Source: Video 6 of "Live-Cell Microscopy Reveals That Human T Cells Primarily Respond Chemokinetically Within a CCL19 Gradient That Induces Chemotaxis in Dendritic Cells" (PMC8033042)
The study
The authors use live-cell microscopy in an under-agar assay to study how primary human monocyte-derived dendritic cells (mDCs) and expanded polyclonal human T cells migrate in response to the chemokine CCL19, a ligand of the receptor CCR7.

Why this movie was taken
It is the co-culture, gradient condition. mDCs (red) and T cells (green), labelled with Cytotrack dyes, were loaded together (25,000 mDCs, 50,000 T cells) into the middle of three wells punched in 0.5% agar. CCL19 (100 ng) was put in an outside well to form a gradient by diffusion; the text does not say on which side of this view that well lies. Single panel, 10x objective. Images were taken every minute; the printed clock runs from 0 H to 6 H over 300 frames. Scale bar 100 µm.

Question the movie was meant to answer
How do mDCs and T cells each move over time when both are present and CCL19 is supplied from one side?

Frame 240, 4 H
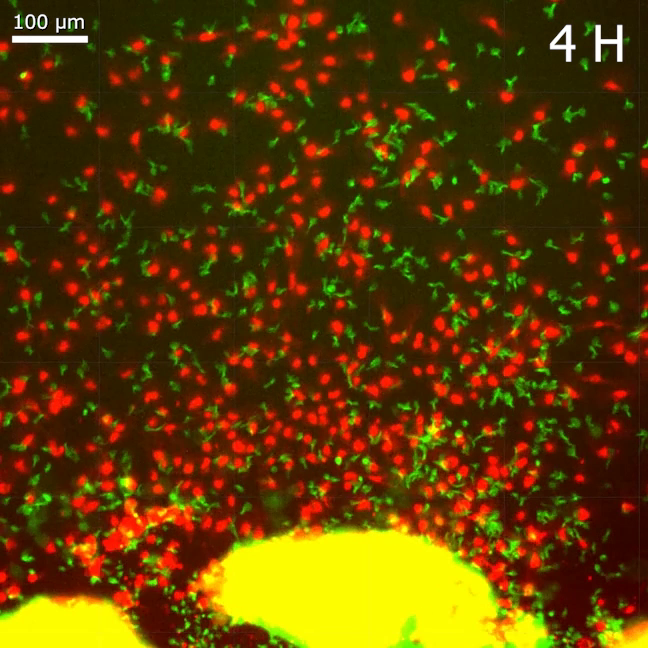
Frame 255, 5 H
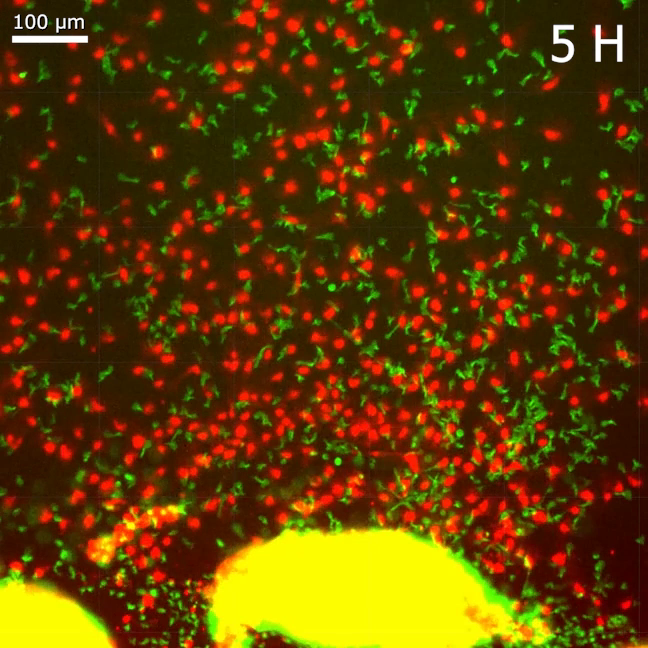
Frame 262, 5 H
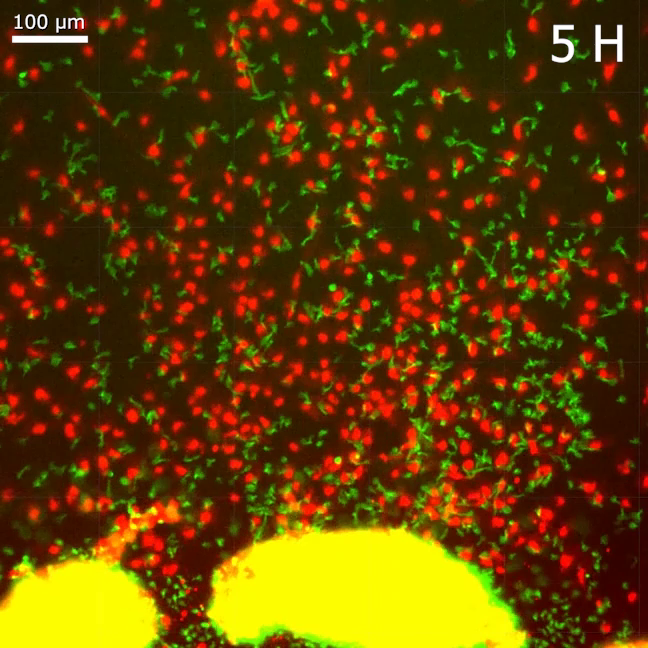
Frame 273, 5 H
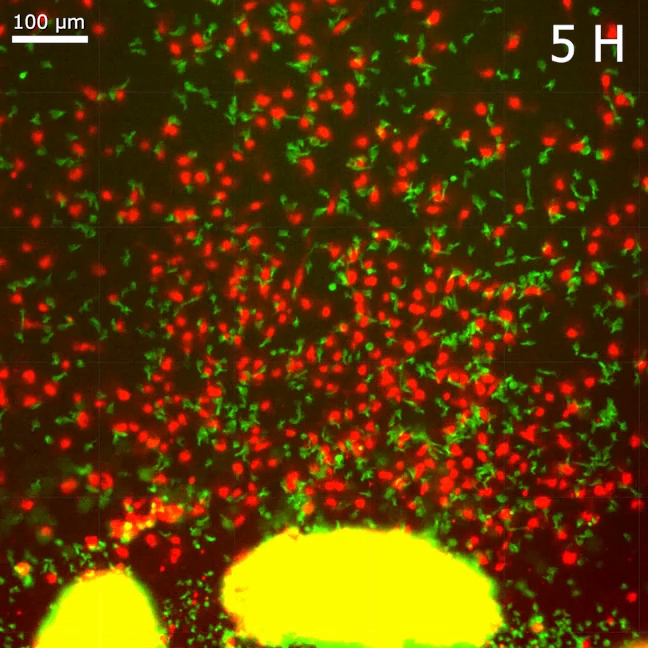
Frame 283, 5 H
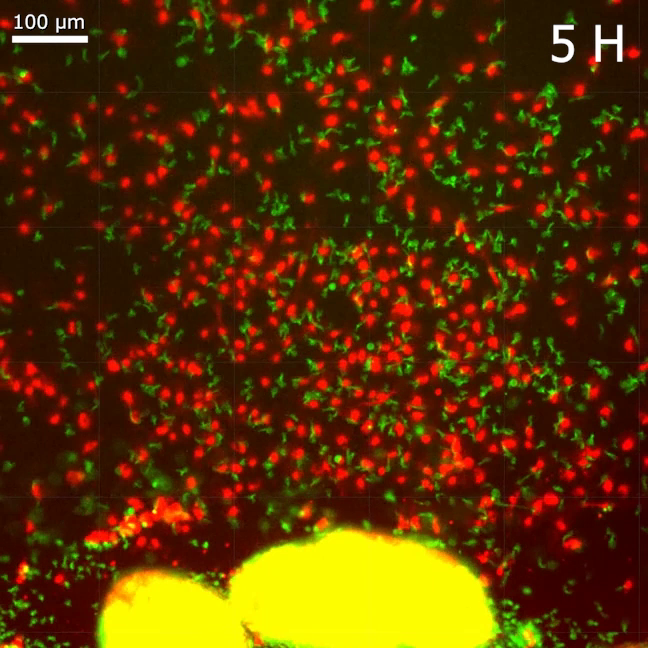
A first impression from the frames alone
The dendritic-cell wave detaches as a band although a large source remains. By about frame 274 dendritic cells are scarce next to the mass. They are denser some 100-400 µm further out, so the wave looks like a detached pulse. A source that is still large argues against simple exhaustion of cells. In other work, dendritic cells remove CCL19 through CCR7 and so steepen their own gradient, which can produce travelling bands. A possible reading is that cells already ahead consume ligand and leave a chemokine-poor zone, so cells behind them get little directional signal. Alternatives are trapping of the remaining cells by cohesion, or a source left with mostly non-responders.

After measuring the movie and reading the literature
Dendritic cells thin out beside their source
In one movie, dendritic cells become about three times rarer beside the cell clump in the last hour because fewer come out while those already outside keep moving away; why fewer come out is untested, and the expected sign of cells having used up the signal, loss of direction at the rear, was not seen.

Two tests that would settle the cause could not be run: blocking adhesion, and loading dendritic cells alone at the co-culture dose. One that could be run came out against my earlier version: by counting, the strip does not repeat in the uniform co-culture movie.

What is seen, in one movie. Dendritic cells leave a mass of dendritic and T cells and crawl under agar toward CCL19. In the last hour those within 50 µm of the mass fall from about 30 to 10 per frame, while those 200-350 µm out rise to 73. Density on a fixed strip by the well, relative to a strip further out, falls from 0.94 to about 0.45. It is no detached pulse: density climbs over about 150 µm to a broad plateau at about twice the level.

Outflow past a fixed line falls from 21 to 8 cells per 10 frames, though that count partly follows local density. Cells still outside near the mass keep going: at frames 270-300, 27 of 37 tracked steps there are moving and none of the 27 points inward on balance. They are as directed as cells in the middle of the field (0.70 against 0.69).

The first reader suggested that cells ahead eat the chemokine and leave those behind without direction, as Dictyostelium do under agarose (PMC4794234). Loss of direction at the rear was not found. Some evidence leans the other way: fewer rear steps are moving than before (27/37 against 100/110), one neighbouring zone is weaker at one step length, and including a stuck clump lowers rear bias. The dextran curve cannot exclude ligand removal (PMC9234131). I give depletion about 15%.

Why outflow falls is inferred. The mass ends smooth, outflow nearly stops in the uniform co-culture where masses become balls, and Figure 2 has rounded masses with sparse borders in both CCL19 co-culture panels. But the mass was already fairly smooth (0.90) at peak outflow, and in the uniform co-culture outflow fell before rounding was complete. Co-cultures held half the dendritic cells, so a shortage of responders fits as well. Outflow also falls in the dendritic-cell-only gradient movie without a strip.

The paper's text does not mention the strip. What remains is a modest, single-movie description with its cause open.

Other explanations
1. Too few responders left in the source, about 35%, equal to compaction. For: half the mDC load; rear cells include more non-movers. Against: nothing direct; saturation hides the mass.

2. Ligand depletion by cells ahead (first reader's reading), about 15%. For: fewer steps at the rear are moving, 27/37 at f270-300 against 100/110 at f200-250 in the same zone, and 48/52 in Video 1; with the clump region included, rear cosine was 0.41 in one zoning (680-760 µm) and 0.60 (0.43-0.74) in another. Against: movers stay directed, 0 of 27 inward, and keep their speed (3.13 against 2.90 µm/min); Video 1, with more mDCs, has no strip. Slow cells are also common in uniform CCL19 (49/67 moving at the rear of Video 3), so low mobility is not specific. Local depletion inside the mass, or in the last frames, is not excluded.

3. Fading gradient over time, about 15% as a contributor. For: bias falls in Videos 6 and 1, as in Fig 1D-E. Against: no strip in Video 1.

4. Shift of the mass: left part detaches; the central top does not recede (691 to 661 µm). Possible at the sides only.

5. Glare or mask artefact, below 5%: the fixed-strip ratio and the 50-100 µm loss lie outside the affected rim.

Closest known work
PMC4794234 (passages opened), nearest: Dictyostelium under agarose break down uniform folate; a dense directed front forms and cells behind are undirected. Same assay type and proposed mechanism. Differs: ligand comes from outside here and rear movers stay directed.

PMC6143661 (abstract and passages opened): ICAM-1/LFA-1 clustering of T cells holds them back from leaving tumours; blocking it increases exit. Same idea for the cohesion reading; differs in cells and setting, and adhesion was not touched here.

PMC9234131 (passages opened): CCL19 gradients are shorter than dextran ones, so Fig 1B cannot exclude ligand removal.

PMC13061319 (listing only): macrophages deplete C5a and make their own gradient.

Work on CCR7 as sensor and sink for CCL19 is recalled from memory; a title search did not return it, so it was not checked.

Left as new: only a description of late thinning beside a co-culture source, in one movie.

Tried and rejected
Withdrawn from the first version: the repeat in Video 7 (not borne out by counts); solidity '0.80 at f213 to 0.98 at f300' as evidence of timing (the course is not monotonic: 0.90 at f145-175, 0.78 at f205, 0.92 at f235, 0.97 at f295); 'mDC-only 0.70-0.91' (Video 1 reaches 0.93).

A check gave lower rear bias with the static clump included; excluding it removed the deficit, so the result depends on that choice. At 12-frame steps, f270-300, the 600-660 µm zone has cosine 0.57 (0.38-0.73) against 0.77 at 350-500 µm, while 660-720 µm has 0.72 (n = 16 moving steps). So a weaker zone exists but is not the one nearest the mass, and 8-frame steps give 0.65 there.

A parallel script failed and was rerun. The front 0-200 µm zone was not used because fast cells leave the view. Contour jitter was uninformative. Videos 2 and 4 were not measured. Search 39 gave no direct match for DC/T-cell clusters blocking exit.

